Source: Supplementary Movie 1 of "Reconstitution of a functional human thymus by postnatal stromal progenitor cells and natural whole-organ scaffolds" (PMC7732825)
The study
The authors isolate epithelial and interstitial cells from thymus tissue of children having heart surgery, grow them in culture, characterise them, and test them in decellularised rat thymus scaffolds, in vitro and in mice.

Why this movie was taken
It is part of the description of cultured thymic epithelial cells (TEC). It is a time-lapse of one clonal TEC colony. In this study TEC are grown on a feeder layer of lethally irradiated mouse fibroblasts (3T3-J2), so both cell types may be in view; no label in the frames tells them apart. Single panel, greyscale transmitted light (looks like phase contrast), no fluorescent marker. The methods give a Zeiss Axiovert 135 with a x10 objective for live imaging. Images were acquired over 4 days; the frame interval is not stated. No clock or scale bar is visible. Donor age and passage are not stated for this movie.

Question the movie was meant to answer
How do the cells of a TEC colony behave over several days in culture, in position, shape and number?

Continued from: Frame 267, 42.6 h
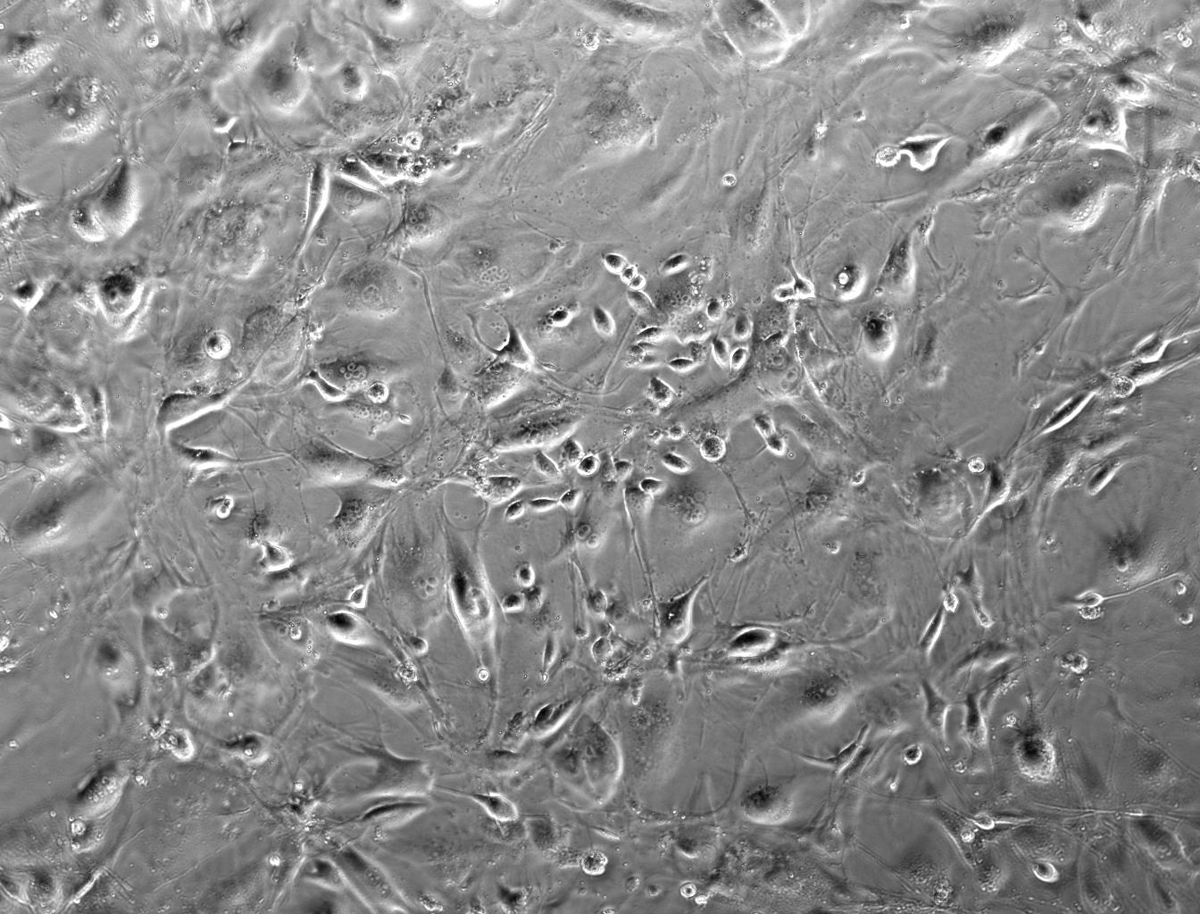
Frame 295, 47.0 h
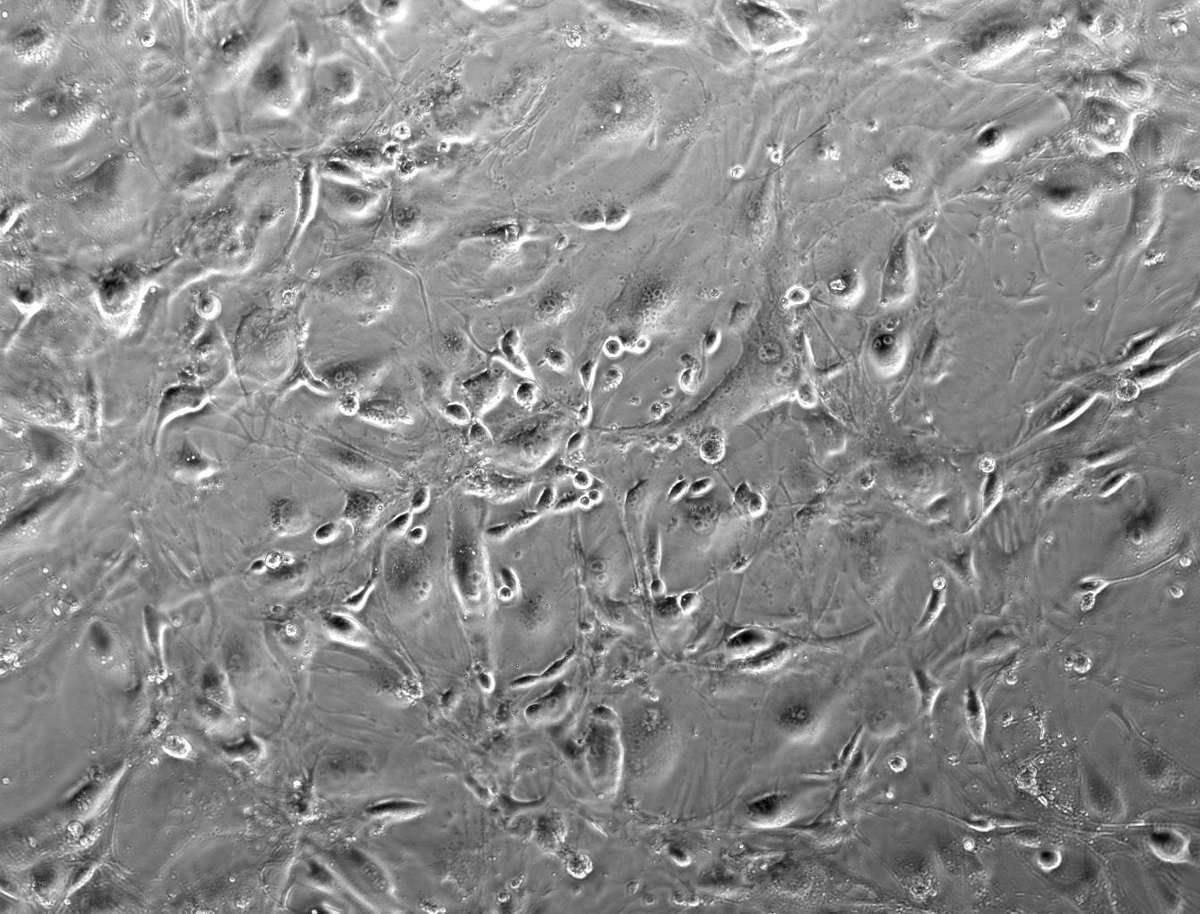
The candidate TEC keep redistributing as individuals, with no net movement toward a sheet. Those crowding the vacuolated feeder cell at 42.6 h split within an hour: some reach a branched cell at one side, others pack along the feeder's lower margin near a round granular body by 44.0 h. They then string along that margin, gather around the branched cell by about 46 h, and by 47.0 h form scattered pairs and short chains extending farther outward. Repeated travel along the same edges supports guidance by feeder borders or matrix, with protrusive traction soon breaking each contact.

The visited feeder cell stays spread, and the granular body persists despite the crowding, so proximity need not mean killing or engulfment; this weakens, without excluding, the phagocyte alternative.

Far from them, a rounded feeder-like cell breaks into granular debris between 42.6 and 43.4 h, probably by lysis independent of TEC contact. The debris remains uncleared at 47.0 h. Some touching small pairs are sisters: one cell stays round from 42.6 to 43.2 h and is two smaller rounded cells in the same place at 43.5 h. Others may be encounters.

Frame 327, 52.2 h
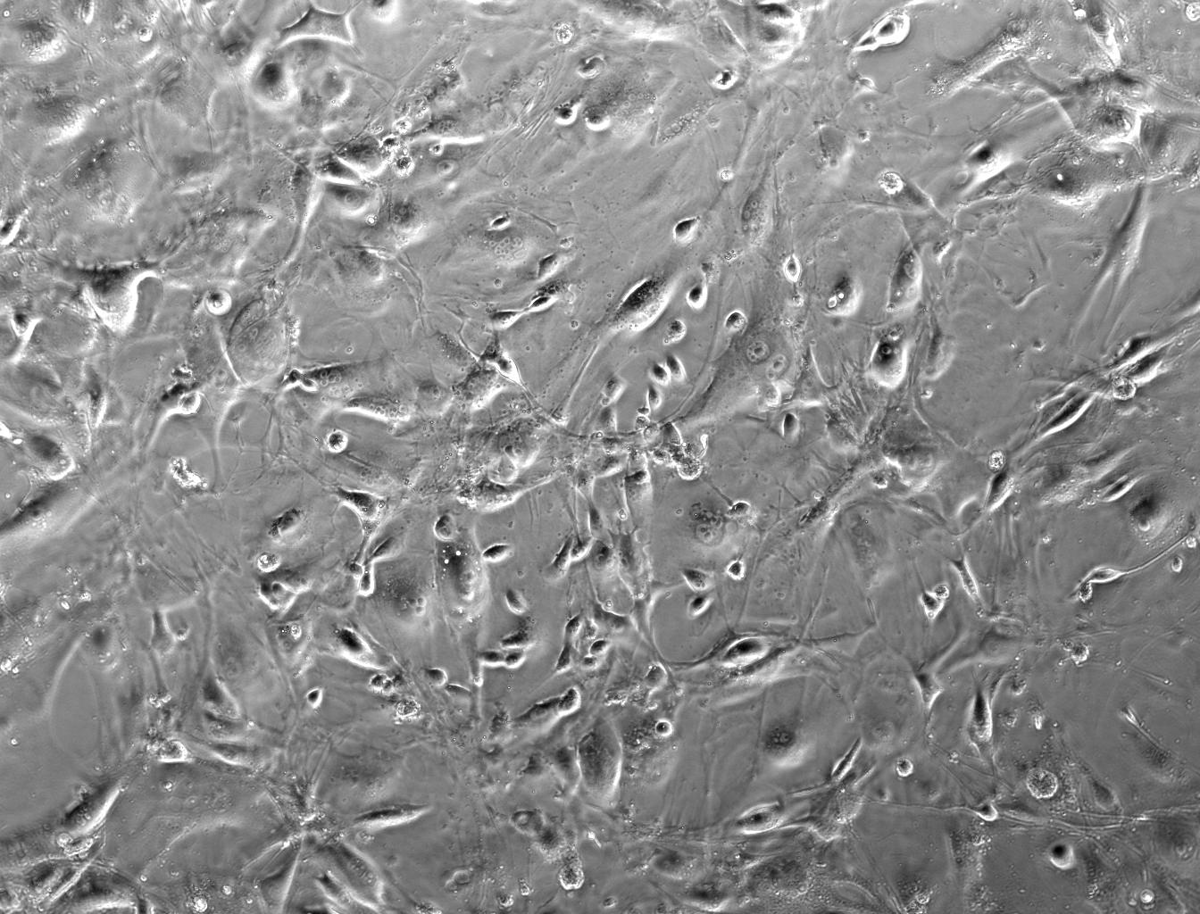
The candidate TEC pass through another gathering and dispersal, and their range is widening. By 47.8 h several leave the vacuolated feeder cell's lower margin and cluster in the flat area below it, while others crawl past its upper side. The lower group works farther down, packs beside a strand between feeders by about 50.4 h, strings back along that strand within an hour, then loosens again. Matrix or feeder edges probably steer this crawling, with weak contacts stopping few cells. At 52.2 h separate small cells also lie well above the earlier gathering sites, so dispersal outpaces cohesion. Growth contributes: one cell rounds up by 49.0 to 49.3 h and is two cells sharing one outline at 49.6 h, and another round at 51.2 h has split by 51.5 h.

Cells crowd the round granular body from 49.6 to 51.4 h, yet it persists, again arguing against rapid engulfment. A flat feeder cell above narrows into a thick spindle as small cells pass, probably contracting reversibly.

The debris I attributed to lysis gathers into one rounded granular body by 48.8 h, so retraction of a damaged but still contractile cell, or uptake by another cell, is also possible.

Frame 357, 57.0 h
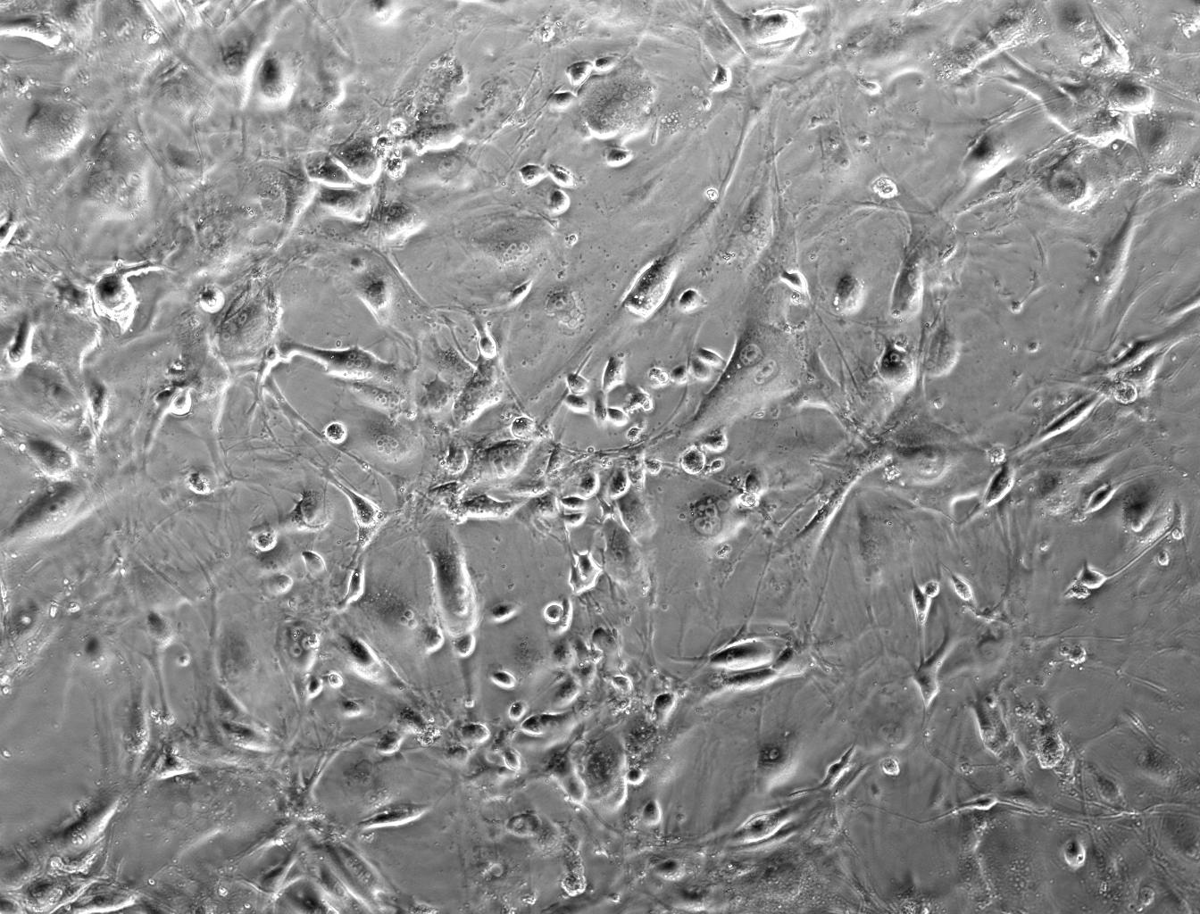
The candidate TEC empty one territory and crowd its two borders, supporting edge-guided crawling over random scatter. At 53.0 h many occupy the flat area below the vacuolated feeder cell. By 55.4 h that area is nearly bare, with cells packed along the feeder margin above and around the large oval cell below; by 57.0 h they loosen and some re-enter. Matrix strands or stiffer edges probably hold them briefly, before traction breaks their weak contacts.

Small cells also form trios well above, including beside a round granular feeder-like cell, so their range still widens. Just above the margin, refractile rounded cells at 55.4 h give way to a knot of small rounded bodies at 56.2 h, then a loose group of spread cells. Mitotic rounding would fit, but blebbing, regrouping or arrivals could produce this sequence.

In the flat area, a feeder-like cell contracts into a thick column by about 54 h and remains so. Its outlasting the small cells' departure suggests that continued crowding is not needed.

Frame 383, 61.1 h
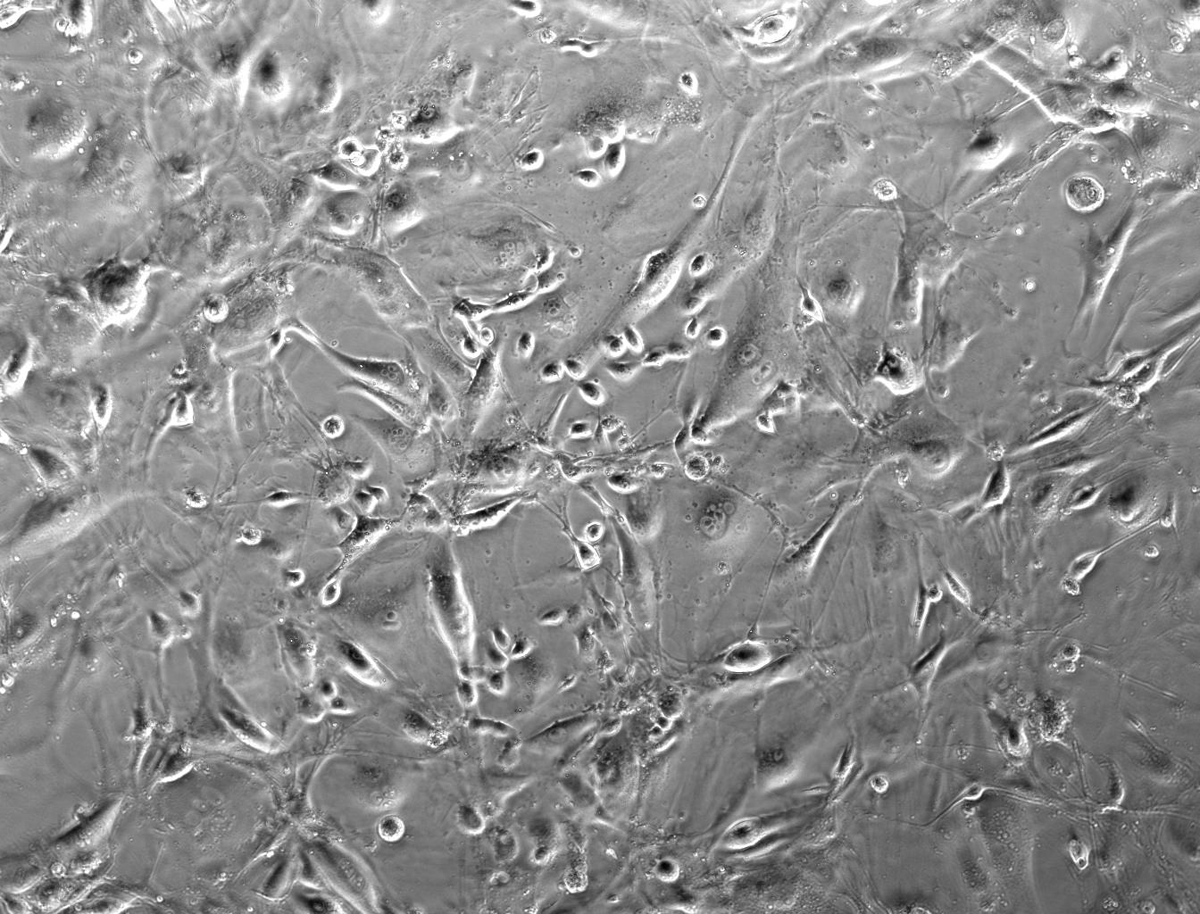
The candidate TEC repeatedly re-enter and vacate the flat area below the vacuolated feeder cell, which fits a mobile population held back by its borders. Small cells occupy the flat area by 57.6 h, string out, then gather along the strand on one side by 59.0 h. By 60.5 h the open surface is nearly bare again, and at 61.1 h a few cells re-enter from the lower end of the column-shaped feeder. Above the margin, the knot spreads along the central spindle cell and ends as a loose chain. Traction still outpulls their contacts.

Near the branched cell, one round small cell is joined by a second at 59.0 to 59.7 h and is single again by 60.5 h, so some touching pairs are only encounters. Others are divisions: a cell that is a lone sphere at 59.5 and 59.8 h is two separating cells at 60.2 h, and another below the flat area splits between 59.5 and 59.8 h. Rounding in one place, then two smaller bodies there, is what separates the two cases.

Far from the crowd, a feeder-like cell rounds into a large refractile sphere by 58.4 h and stays round to 61.1 h. Such a long rounding suggests stalled mitosis or dying rather than ordinary division.

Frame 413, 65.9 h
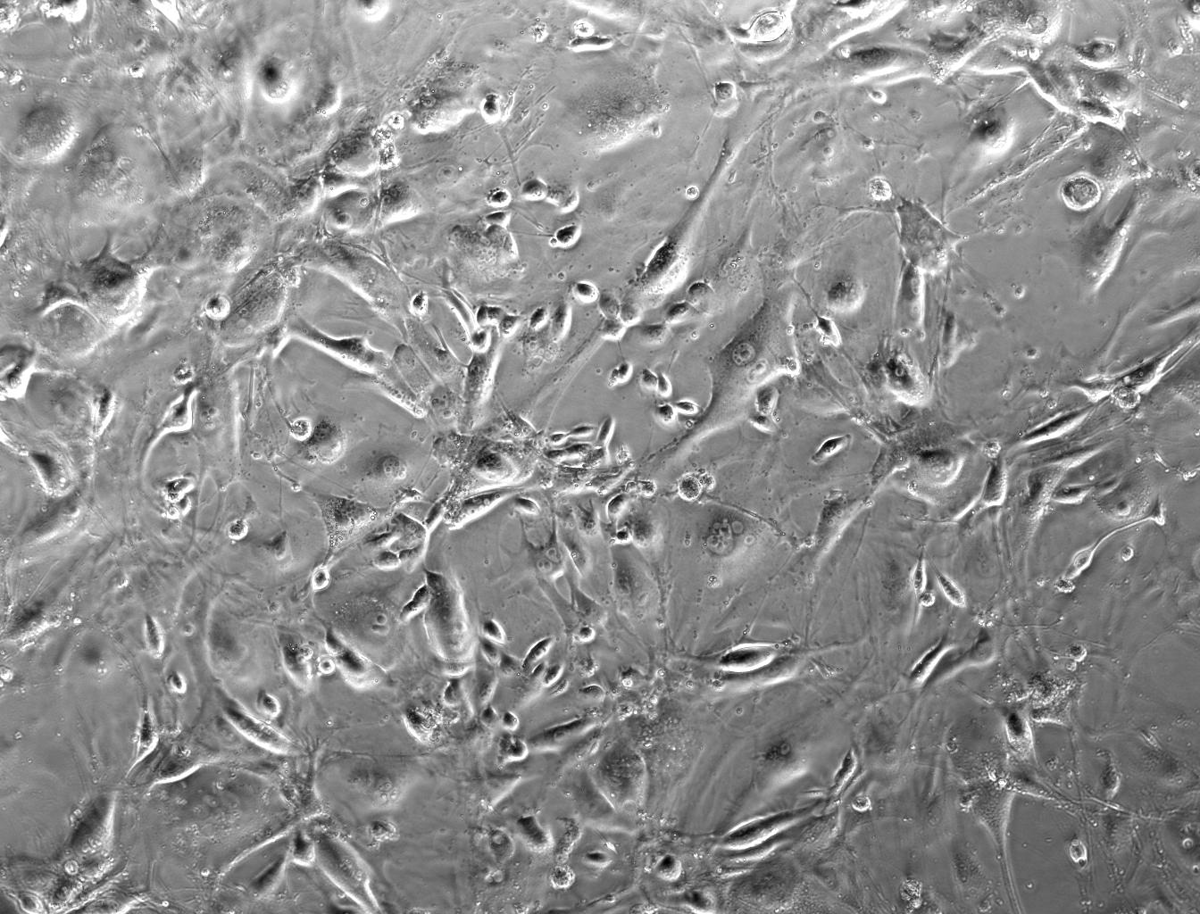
The candidate TEC keep exchanging contacts, and their packing now briefly includes side-by-side contact as well as end-to-end chains. The loose chain beside the central spindle cell breaks up within an hour. By 62.7 h many of its cells have crossed to the neighbouring large feeder, and they spread back over the open surface by 64.3 h. By 65.9 h several elongated cells lie parallel along the strand below, while others line up at the spindle's lower end. Shared matrix probably aligns them, although stronger lateral adhesion is possible; the brevity of earlier groupings warns against calling this a sheet.

Small cells also reoccupy the flat area. Late in the interval the column-shaped feeder loses its drawn-out lower end and becomes shorter and broader beside them, probably because adhesion there released.

Multiplication continues: beside the flat area, a cell that is round at 64.0 and 64.3 h is two smaller cells at 64.6 h. High above, a compact rounded trio near 62.7 h opens into loose cells, compatible with division or regrouping. The distant refractile sphere stays round, now for over seven hours, strengthening the case for mitotic arrest or dying.

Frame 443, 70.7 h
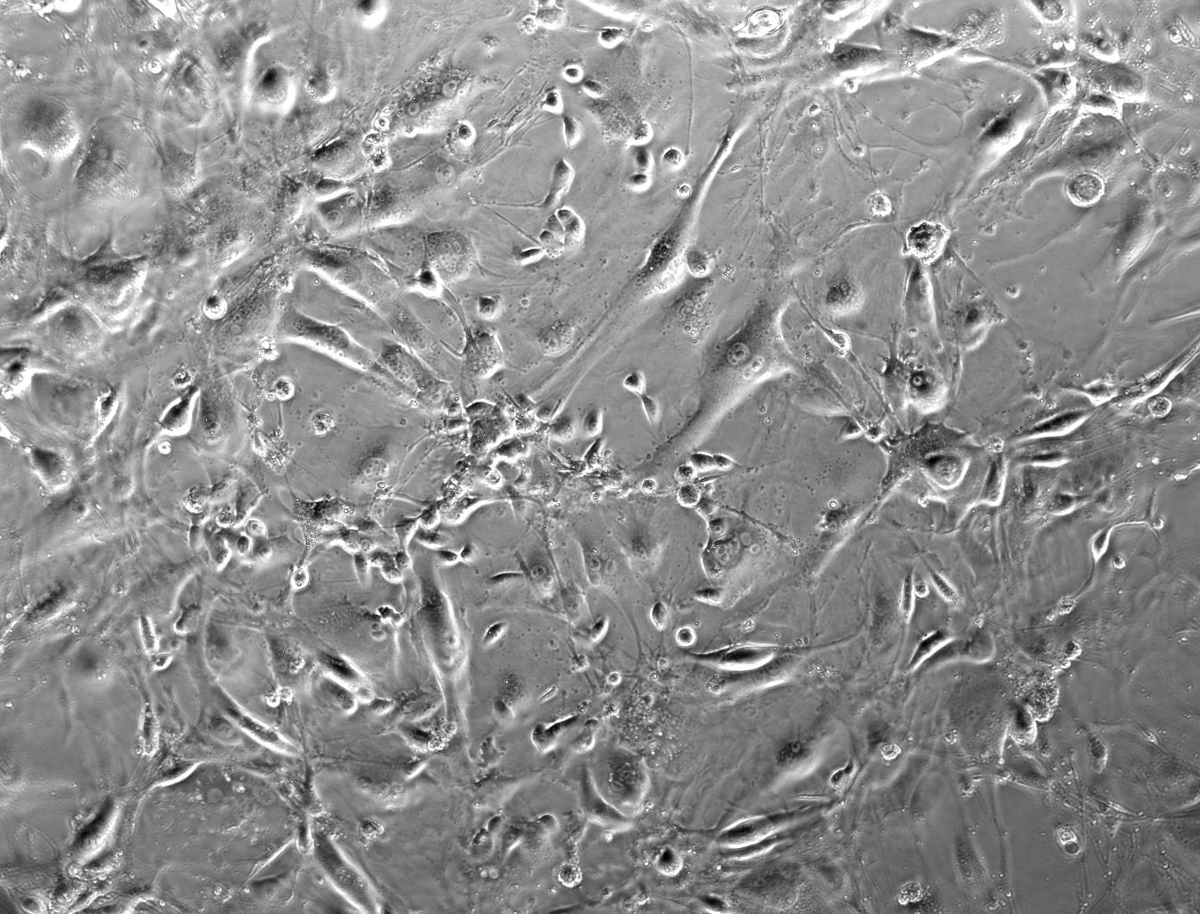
A large feeder cell on the upper border of the flat area appears to collapse while candidate TEC crowd it. From about 67.5 h it narrows, by 69.1 h it is a bright, contracted body, and by 69.9 h it has given way to a lobed, granular mass. At 70.7 h small cells pack the site, with fine fibres radiating where it had spread. Radiation damage followed by actomyosin contraction and loss of adhesion could explain this; the TEC may have displaced or hastened it, or only gathered there. My 47.0 h inference that visited feeders survive therefore does not hold generally, and phagocytes are again harder to dismiss.

Feeder loss also occurs away from crowds: a flat granular cell rounds by 67.5 h and stays round, and one above the branched cell balls up by 70.7 h. The distant sphere remains round after twelve hours, whereas a neighbouring spindle rounds and re-elongates within about three, so rounding there was reversible or mitotic.

The TEC largely leave the flat area for its borders, still without a sheet, and keep dividing as they go: single spheres at 67.8 to 68.2 h and, well away from the crowd, at 68.8 to 69.1 h are each replaced within about twenty minutes by two abutting cells.

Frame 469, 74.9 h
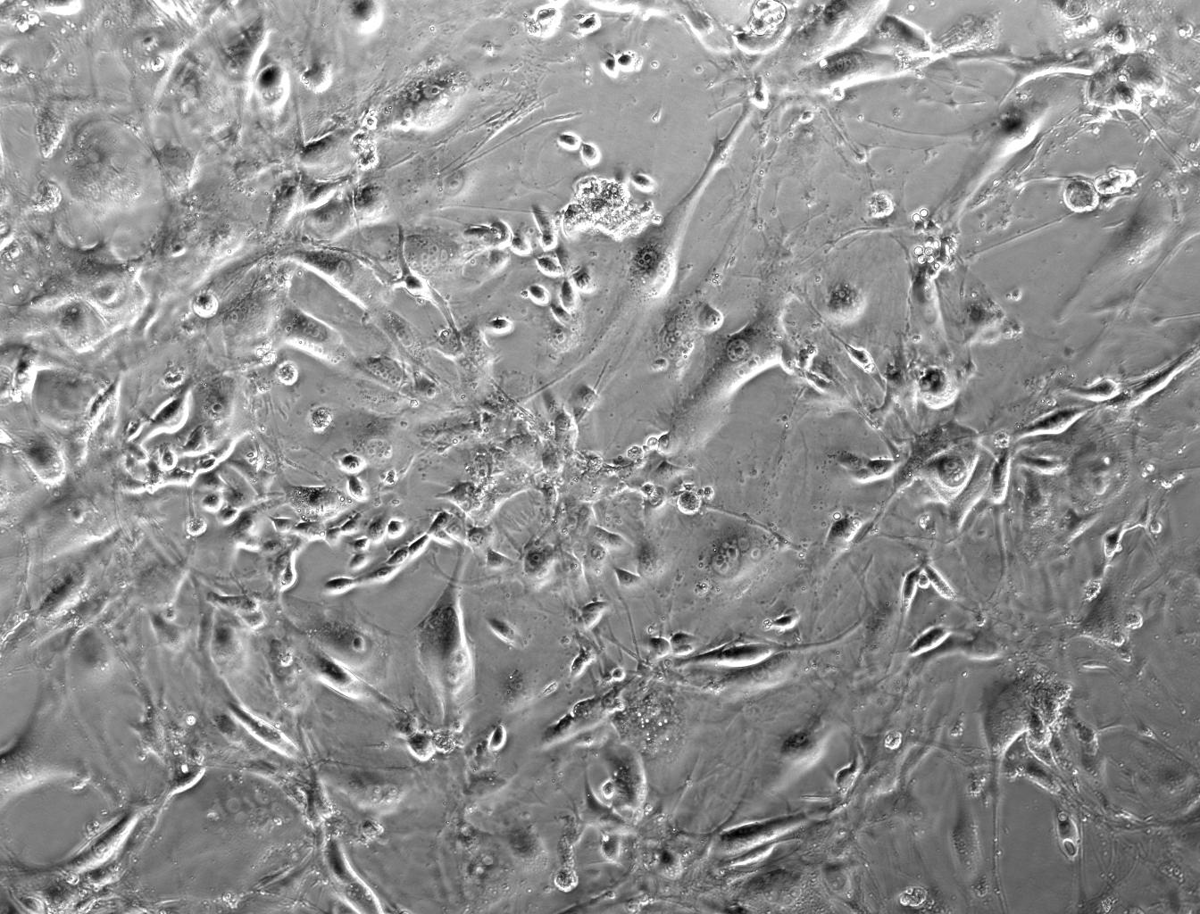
The collapse near the flat area now looks like true feeder death. Its lobed body, still crowded at 71.4 h, is reduced by 72.2 h to granular residue and fibres, probably retraction fibres and matrix. Most candidate TEC leave almost as quickly, so whether they tore it apart, took up fragments or only gathered there remains open.

The cells part in two directions. Some climb and form a loose cluster of about a dozen by 73.4 h. Others enter the flat area and pack above the column-shaped feeder, then by 74.2 h align end to end along the margin. Traction and edge guidance still outweigh cohesion.

The balled feeder above the branched cell fragments by 71.4 h, consistent with death away from dense crowding. The long-lived sphere gains a refractile neighbour by 73.4 h that turns granular by 74.9 h; late failed division or an arriving, dying cell could explain it. A large granular mass appears beside the upper cluster only at 74.9 h, so it may be settled debris rather than local killing.

